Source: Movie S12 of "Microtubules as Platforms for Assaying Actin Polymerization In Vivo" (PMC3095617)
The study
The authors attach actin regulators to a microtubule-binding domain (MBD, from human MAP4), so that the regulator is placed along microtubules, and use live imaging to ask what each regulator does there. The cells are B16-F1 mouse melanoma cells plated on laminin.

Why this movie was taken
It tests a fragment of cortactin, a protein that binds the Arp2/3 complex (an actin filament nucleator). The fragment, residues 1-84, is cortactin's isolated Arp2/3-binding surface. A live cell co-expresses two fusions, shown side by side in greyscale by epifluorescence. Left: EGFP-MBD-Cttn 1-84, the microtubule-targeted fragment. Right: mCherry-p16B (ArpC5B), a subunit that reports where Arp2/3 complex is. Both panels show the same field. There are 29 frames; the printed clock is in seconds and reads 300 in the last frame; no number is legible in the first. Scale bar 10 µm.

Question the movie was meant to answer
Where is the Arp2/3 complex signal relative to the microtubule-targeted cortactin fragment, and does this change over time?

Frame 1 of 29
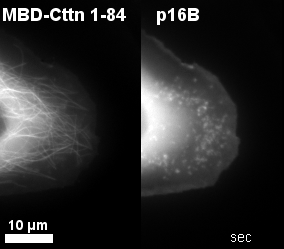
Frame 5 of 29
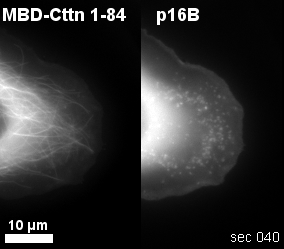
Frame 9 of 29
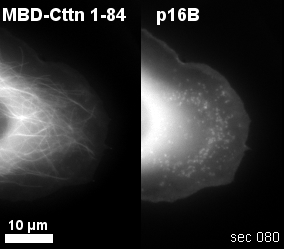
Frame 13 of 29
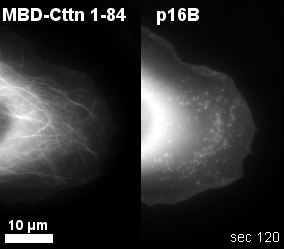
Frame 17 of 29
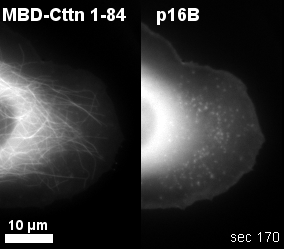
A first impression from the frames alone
The bait seems to go to Arp2/3 sites, instead of Arp2/3 going to the bait. Seen: faint MBD-Cttn 1-84 spots coincide with many p16B puncta away from filaments, from first frame to last. My earlier measurement gave about 83% of puncta with raised fragment signal, against 53% (near chance) for MBD alone and 87% for MBD-cortactin. Known: residues 1-76 bind free Arp2/3 only at micromolar affinity, and cortactin prefers branch junctions. Inference: a dense local group of Arp2/3 at actin patches can hold a weak binder, whereas a microtubule coated with the weak binder cannot hold dilute Arp2/3. If so, this short surface is enough for enrichment at Arp2/3-rich sites in a cell, without the F-actin repeats. Leakage of p16B signal into the fragment channel is the main rival, because exposures differ between movies.

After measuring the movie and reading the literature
Faint bait fluorescence sits on Arp2/3 spots
In the one cell that could be measured, a small piece of cortactin tied to microtubules to catch the Arp2/3 actin-nucleating complex also shows faint signal at the cell's own Arp2/3 spots, but whether it binds there or the other colour channel spills over is not settled.

What the claim lacks comes first. It rests on one cell expressing the fragment (1 of 1), and the deciding controls (p16B-only cells, an Arp2/3-binding mutant, Arp2/3 inhibition) are not among the movies. The internal leakage test proposed by the first reader did not favour binding.

The experiment asked whether a piece of cortactin that grips Arp2/3 can pull Arp2/3 onto microtubules. The authors answer no, and Figure 5 supports them. The observation here is the reverse: some of the bait appears at the cell's own Arp2/3 spots.

The spots are there. After aligning the panels, the fragment signal averaged over p16B puncta is a small centred spot, present only while the punctum is. In thin lamella 85% of 536 punctum-by-frame measurements show a local rise, median about 10% of the diffuse level, 0.315 of the p16B excess. The ratio is 0.093 with MBD alone, 0.071 with MBD-VV and 0.267 with full-length MBD-cortactin, one cell each. The first reader's percentages are reproduced, but the controls are not blank, the percentage is insensitive in the crowded MBD movie, and a strict off-filament filter leaves 76 measurements, 76% positive at ratio 0.17.

Cause is unsettled. Against binding: the slope along the rim is 0.30, the same as at puncta, and between puncta it is 0.42, as leakage or shared thickness would give. In thick regions MBD-VV even exceeds the fragment (0.39 against 0.165), though broad structure confounds that. For binding: p16B spots dim to 0.79 while fragment spots stay at 1.09, a 1.37-fold ratio rise whose interval (1.01-1.87) barely clears one; full-length cortactin gives a clear 1.94. Normalised to the diffuse pool the order is MBD 0.11, VV 0.20, fragment 0.48, cortactin 0.62.

My judgement: weak real enrichment about 50%, leakage 30%, thickness 20%. Exposures are unknown and the data are display-scaled 8-bit. The mechanism, a dense cluster holding a weak binder without F-actin repeats, is inference.

The source paper does not report it; the legend says no co-localization was discernible. S5 and S6 images were not opened, only their legends. The nearest work opened is in vitro: cortactin's preference for branch junctions and the 1-76 fragment on Arp2/3. Weed 2000, the most relevant cell study, could not be opened. If real, this is a modest cell-level case of a known preference.

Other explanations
1) Leakage of mCherry-p16B into the EGFP panel, about 30%. For: equal rim and puncta ratios; G excess nearly proportional to R (fit slope 0.40, intercept -0.87); no lag; the leakage ceiling in this movie is loose (0.40). Against: the ratio rises with time; VV and MBD bound leakage at <=0.02-0.08 and about <=0.1, but only under their own unknown exposure and display scaling; mCherry emission into an EGFP band is normally small (established knowledge). 2) Local thickness or diffuse pool, about 20%. For: weak spots with MBD and VV; between-puncta texture co-varies in all four p16B movies, and in the main movie more steeply than at puncta. Against: normalised enrichment 0.48 against 0.11 and 0.20; puncta slope divided by between-puncta slope is MBD 0.35, VV 0.38, 1-84 0.80, cortactin 1.39 (my division), one cell each. 3) Chance overlap with microtubules: largely excluded by displaced and other-time nulls. 4) Recruitment through another partner: untested; contained in the 50%.

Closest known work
Nearest opened: PMC10613254 (Nat Commun 2023, passages opened): cortactin 1-76 bound to Arp2/3 by cryo-EM; allows that it may bind tighter at branch junctions, and cites earlier 1-84 work concluding shorter N-terminal pieces bind junctions more weakly; in vitro. PMC3762189 (eLife 2013, passages opened): full-length cortactin binds branch junctions over two orders of magnitude more tightly than filament sides; in vitro, repeats present. PMC3095617 (source, opened): full-length MBD-cortactin reaches lamellipodia; no such statement for 1-84. PMC11102864 (abstract only): cortactin prefers activated Arp3. Weed et al. 2000 (title only, in a reference list; the id I tried was not in the open collection): lamellipodial localization requires both F-actin and Arp2/3 interactions; its title speaks against 1-84 alone sufficing there, and it could not be checked. What is left as new, if real: the isolated 1-84 surface weakly marking Arp2/3 puncta in a living cell.

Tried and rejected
Rim versus puncta leakage test: equal ratios, so no support for binding; the red rim bump is only 1-2 grey levels and edge steps dominate. Between-puncta texture: slope 0.42, higher than at puncta, against a puncta-specific effect. Strict off-filament ring: only 76 sites, 76% positive, ratio 0.17. Nucleus as leakage ceiling: too loose. Per-punctum persistence 0.71: no discriminator, MBD gives 0.79. S11: green clipped. MBD-VV ratio of 0.39 in thick regions, higher than the fragment's there (0.165), was set aside as broad cell-body and microtubule structure; it is a measurement against the claim outside thin lamella.

